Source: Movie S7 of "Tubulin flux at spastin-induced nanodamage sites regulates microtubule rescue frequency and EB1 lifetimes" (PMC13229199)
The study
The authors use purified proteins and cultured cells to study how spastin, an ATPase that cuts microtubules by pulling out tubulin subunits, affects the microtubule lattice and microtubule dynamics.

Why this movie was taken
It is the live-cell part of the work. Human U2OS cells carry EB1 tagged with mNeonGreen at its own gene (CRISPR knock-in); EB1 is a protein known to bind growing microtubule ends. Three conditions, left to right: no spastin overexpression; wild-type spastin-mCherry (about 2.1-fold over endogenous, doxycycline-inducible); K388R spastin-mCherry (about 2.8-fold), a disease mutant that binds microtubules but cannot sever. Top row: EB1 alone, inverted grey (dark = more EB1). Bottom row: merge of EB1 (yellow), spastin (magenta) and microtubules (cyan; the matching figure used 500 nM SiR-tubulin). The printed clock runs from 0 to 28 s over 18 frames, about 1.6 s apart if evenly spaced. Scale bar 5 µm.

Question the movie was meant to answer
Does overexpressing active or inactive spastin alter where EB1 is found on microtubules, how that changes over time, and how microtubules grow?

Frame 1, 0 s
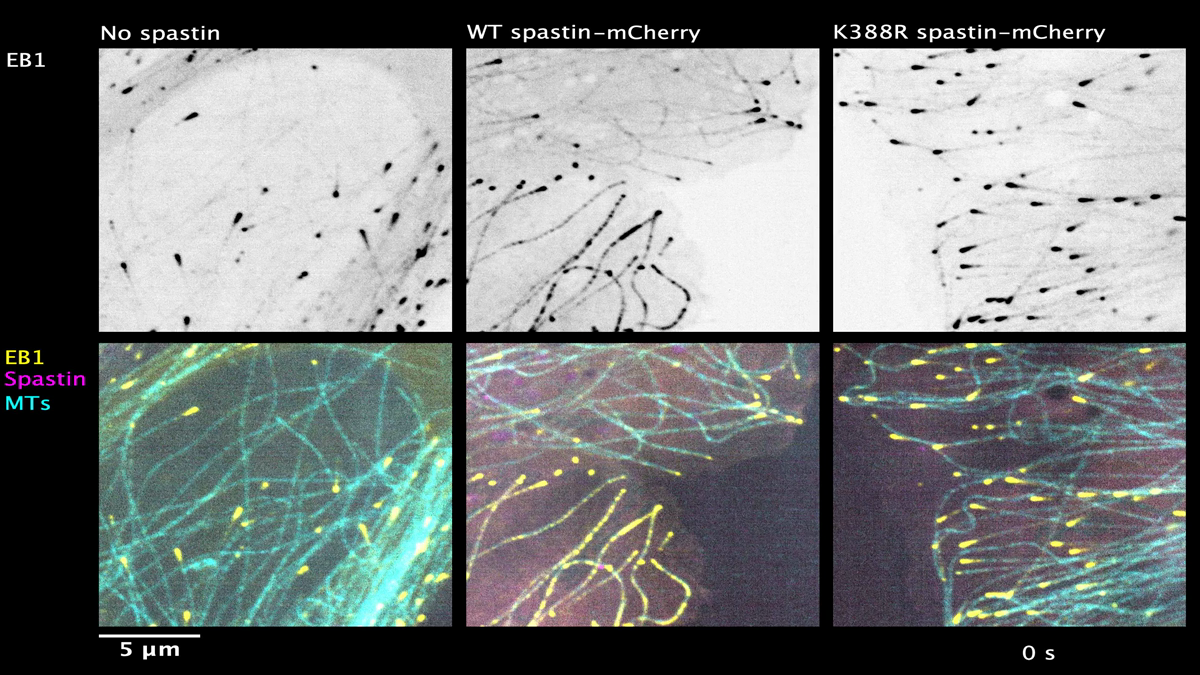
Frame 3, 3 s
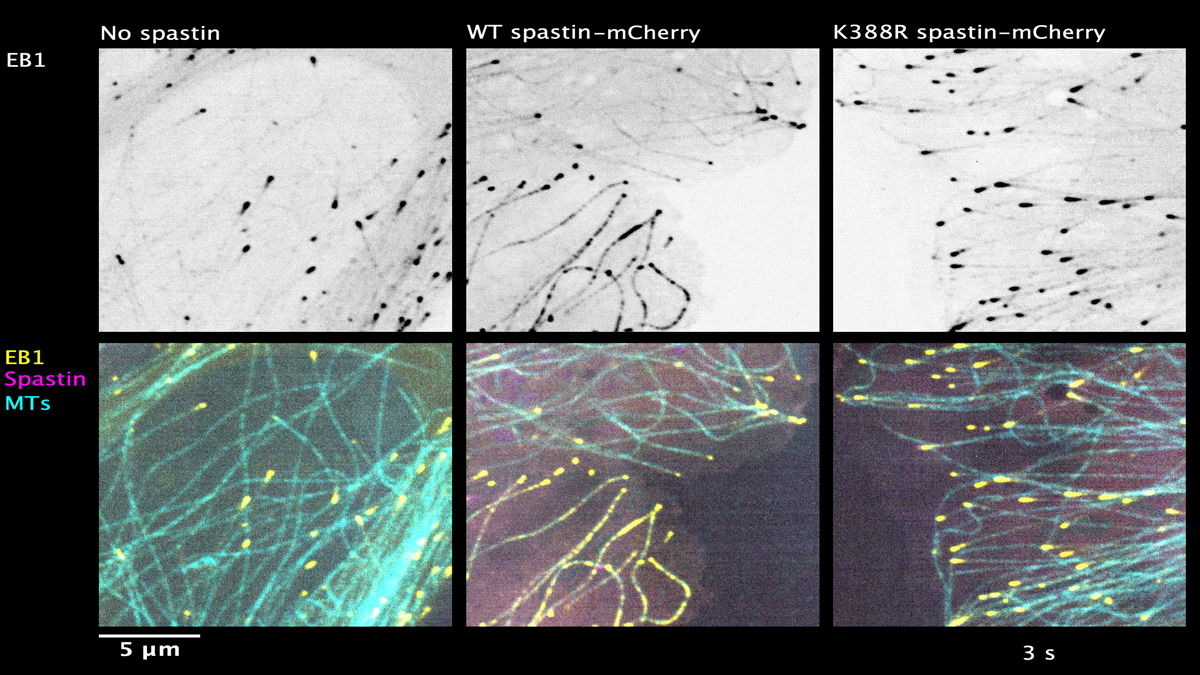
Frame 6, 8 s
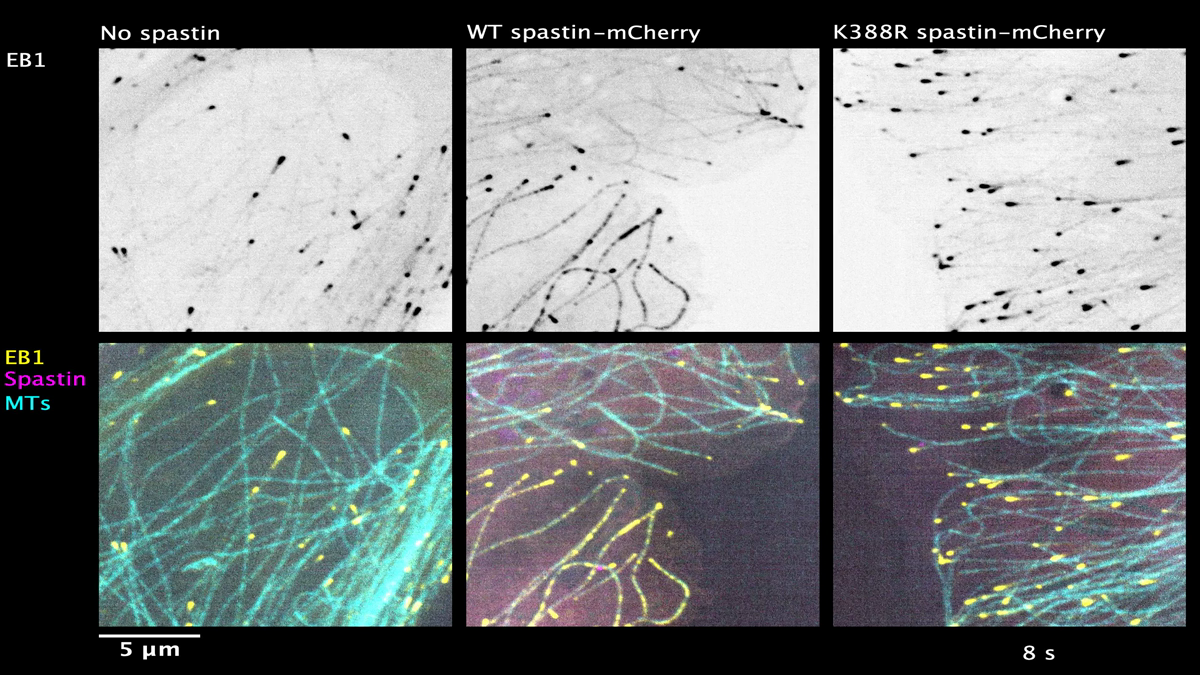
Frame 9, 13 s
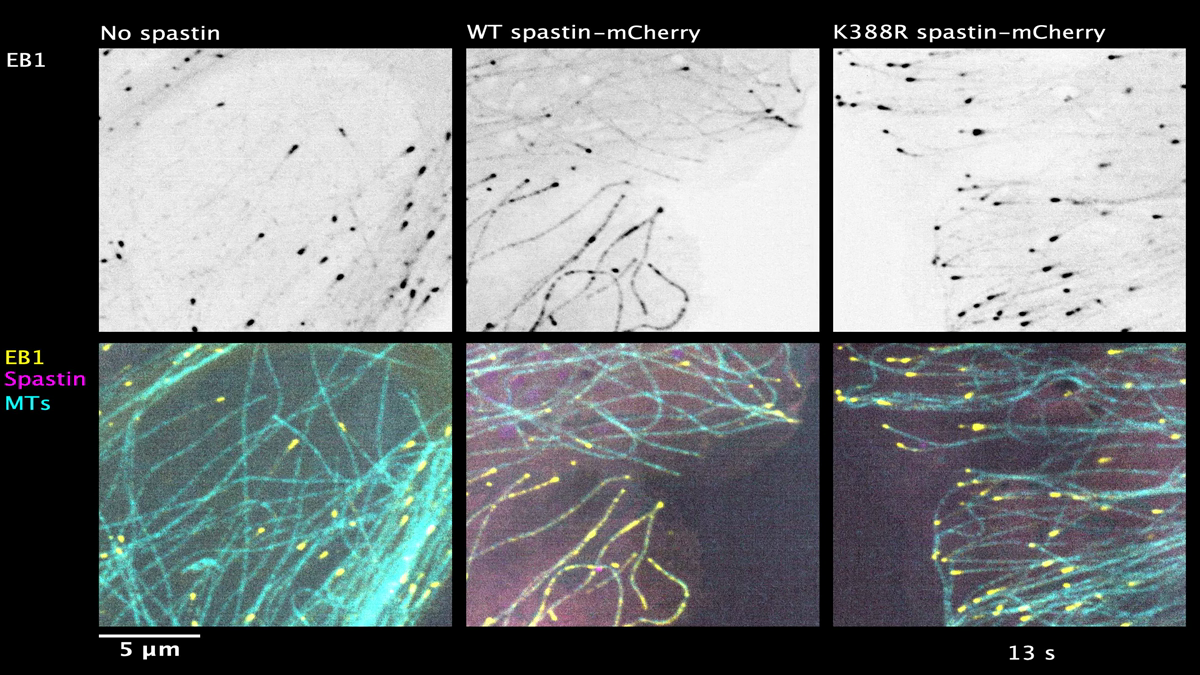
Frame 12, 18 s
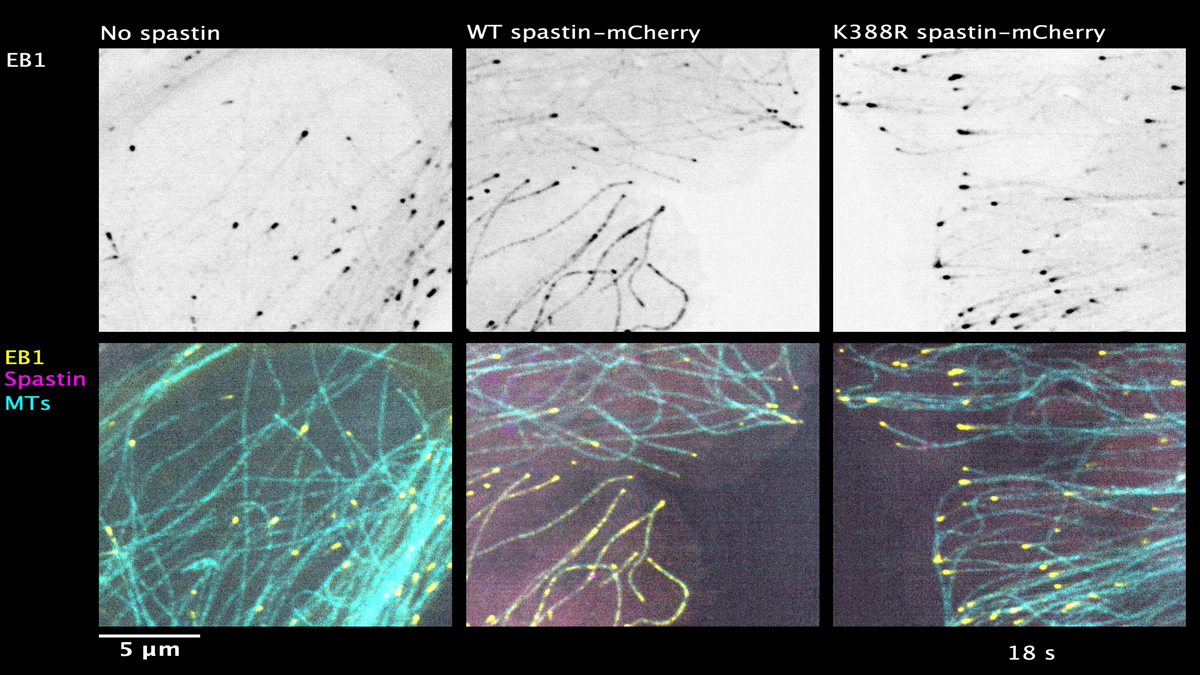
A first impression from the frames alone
Two neighbouring lobes with similar diffuse spastin have very different shaft EB1, yet both grow slowly. Seen: nearly every microtubule in one lobe is EB1-coated, whereas shafts in the adjacent lobe carry only faint EB1 throughout, although the diffuse spastin-mCherry looks comparable. Ends are slow in both. Inference: shaft EB1 may switch on past a threshold set by damage history, tubulin supply or tubulin modification rather than scale with spastin, and slow growth may not depend on shaft EB1. The lobes are possibly two cells.

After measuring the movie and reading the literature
Two spastin cells: slow growth, different EB1 coating
In one pair of touching cell regions with similar amounts of the microtubule-cutting enzyme spastin, EB1 coats the microtubule shafts roughly five to nine times more in one than in the other, yet microtubule ends grow slowly in both.

What cannot be settled comes first. The movie has one pair of lobes. Active spastin, soluble tubulin and the EB1 held at ends could not be measured, and SiR-tubulin was present although the authors left it out when measuring growth. So the cause is untested.

Spastin pulls tubulin out of microtubules; GTP-tubulin refills the gaps and EB1, normally a marker of growing ends, binds along the shaft. In the wild-type spastin panel two lobes touch, probably two cells (inference from separate edges and ends lining up along the border).

The reader's description holds for this pair. Shaft EB1 is 67 in the lower lobe against 8 in the upper by traced segments, or 40 against 7 by all microtubule pixels wherever the border is placed. Diffuse spastin-mCherry does not explain it: at equal distance from the edge it is about equal in the outer 3 µm and 1.2-1.6 times higher in the pale lobe deeper in. At equal local spastin the coated lobe has more shaft EB1 in all four bins.

Ends are slow in both lobes. Of bright tracked spots, 0 of 14 in the pale lobe and 0 of 36 in the coated lobe exceed 4 µm/min, against 30 of 39 without spastin and 41 of 56 with K388R. Many coated-lobe spots are shaft puncta, so the pale lobe carries the argument. Seven of its spots are interior, at 0.6-3.6 µm/min.

Evidence against a strong reading: the pale lobe's shaft EB1 is still about twice the no-spastin panel and above K388R in raw units; only after dividing by soluble EB1 does it equal no spastin. End brightness clips, so depletion of EB1 from ends is not excluded. Display scaling between panels is unknown.

The coated lobe has half the microtubule length per area, which fits more past severing. Soluble tubulin is another candidate: at one spastin dose, more tubulin gives more lattice EB1 in Fig. 3B and in S11 and S12. A switch past a threshold is not supported: coated segments span 5-126 and the paper's cells are spread.

The paper already plots the heterogeneity (Figs 2G, S2D; about 3 of 15 wild-type cells at control level) and slowing with spastin (2H). Fig. 2E appears to show only the coated lobe. What I did not find is shaft EB1 and growth paired in the same cell. The authors speculate that slowing results from EB1 leaving ends for shafts; this one lobe questions that but cannot overturn it. Pairing shaft EB1, mCherry and end speed per cell would decide.

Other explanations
Not exclusive.
(a) Active or MT-bound spastin differs though total mCherry looks alike. For: mCherry puncta in the upper lobe, degradation product on blots. Against: the upper lobe is slow, as expected if spastin is active there. Untested. 30%.
(b) Modest shaft EB1 is enough to slow ends, i.e. the authors' redistribution idea still holds with saturation. For: pale lobe about 2x no spastin and above K388R. Against: normalised to soluble EB1 it equals no spastin and is below K388R. Cannot be settled: end EB1 is clipped. 30%.
(c) Local or basal slowness in the upper lobe. For: only 14 bright spots, about half crowded at the lobe tip, some stalled. Against: 7 interior spots, none above 3.6 µm/min; K388R ends near its edge reach a median 4.8. 25%.
(d) SiR-tubulin with verapamil slows ends in spastin cells. For: the authors omitted both when measuring growth. Against: the control panels, presumably treated alike, move at about 6 µm/min. Alone 10%; synergy not excluded.
(e) Thickness or focus hides a spastin difference. Against: matched distance from edge and matched local spastin both keep the contrast. 10%.
(f) Display or bleaching. Against: same panel, all 18 frames. Under 3%.
(g) Tubulin glutamylation differs. Not testable. 15%.

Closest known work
Nearest: PMC13229199, the source (opened). Same: heterogeneous shaft EB1 (2G, S2D), slowing with spastin level (2H), lattice EB1 set by tubulin at one spastin dose in vitro (Fig. 3B). Left as new: the pairing, in one field, of low shaft EB1 with slow ends, beside a coated neighbour with no more diffuse spastin. 
Its ref. 35 (compression damage moves EB1 to lattice, CLASP2 recruited, growth slowed) is cited there for coupling; not found in the search, not opened.
PMC8798045 (passages opened): SSNA1 slows growth and marks spastin damage in vitro; no cell heterogeneity. 
PMC9294387 (review, passages opened): spastin effects depend on dose; hexamer assembly near MTs; no shaft EB1 against growth. 
PMC11695996 (opening only): glutamylation tunes spastin. PMC3404095 (opening only): spastin RNAi blocks Rac1-driven growth. 
The search covers only openly licensed titles and abstracts, so absence is weak evidence.

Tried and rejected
First tracker counted static puncta and gave 3.3 µm/min for upper moving spots (n=4) against 2.1 (n=12) from the second; both far below controls, so I claim only 'slow', not an exact rate. Both find fast growth in the control panels. 
End EB1 amount (to test depletion of ends): upper peak 155 vs no spastin 188 (p=0.20) and K388R 202 (p=0.004), but 86-100% of spots clip, so rejected; if anything K388R goes against 'ends not depleted'. 
MT-bound spastin rejected for crosstalk. 
Column matching (upper 1.3-1.7x higher) replaced by matching distance to edge, which narrows it to equal near the edge and 1.2-1.6x deeper. 
Threshold reading not supported. Comparison between panels is weak: unknown display scaling.

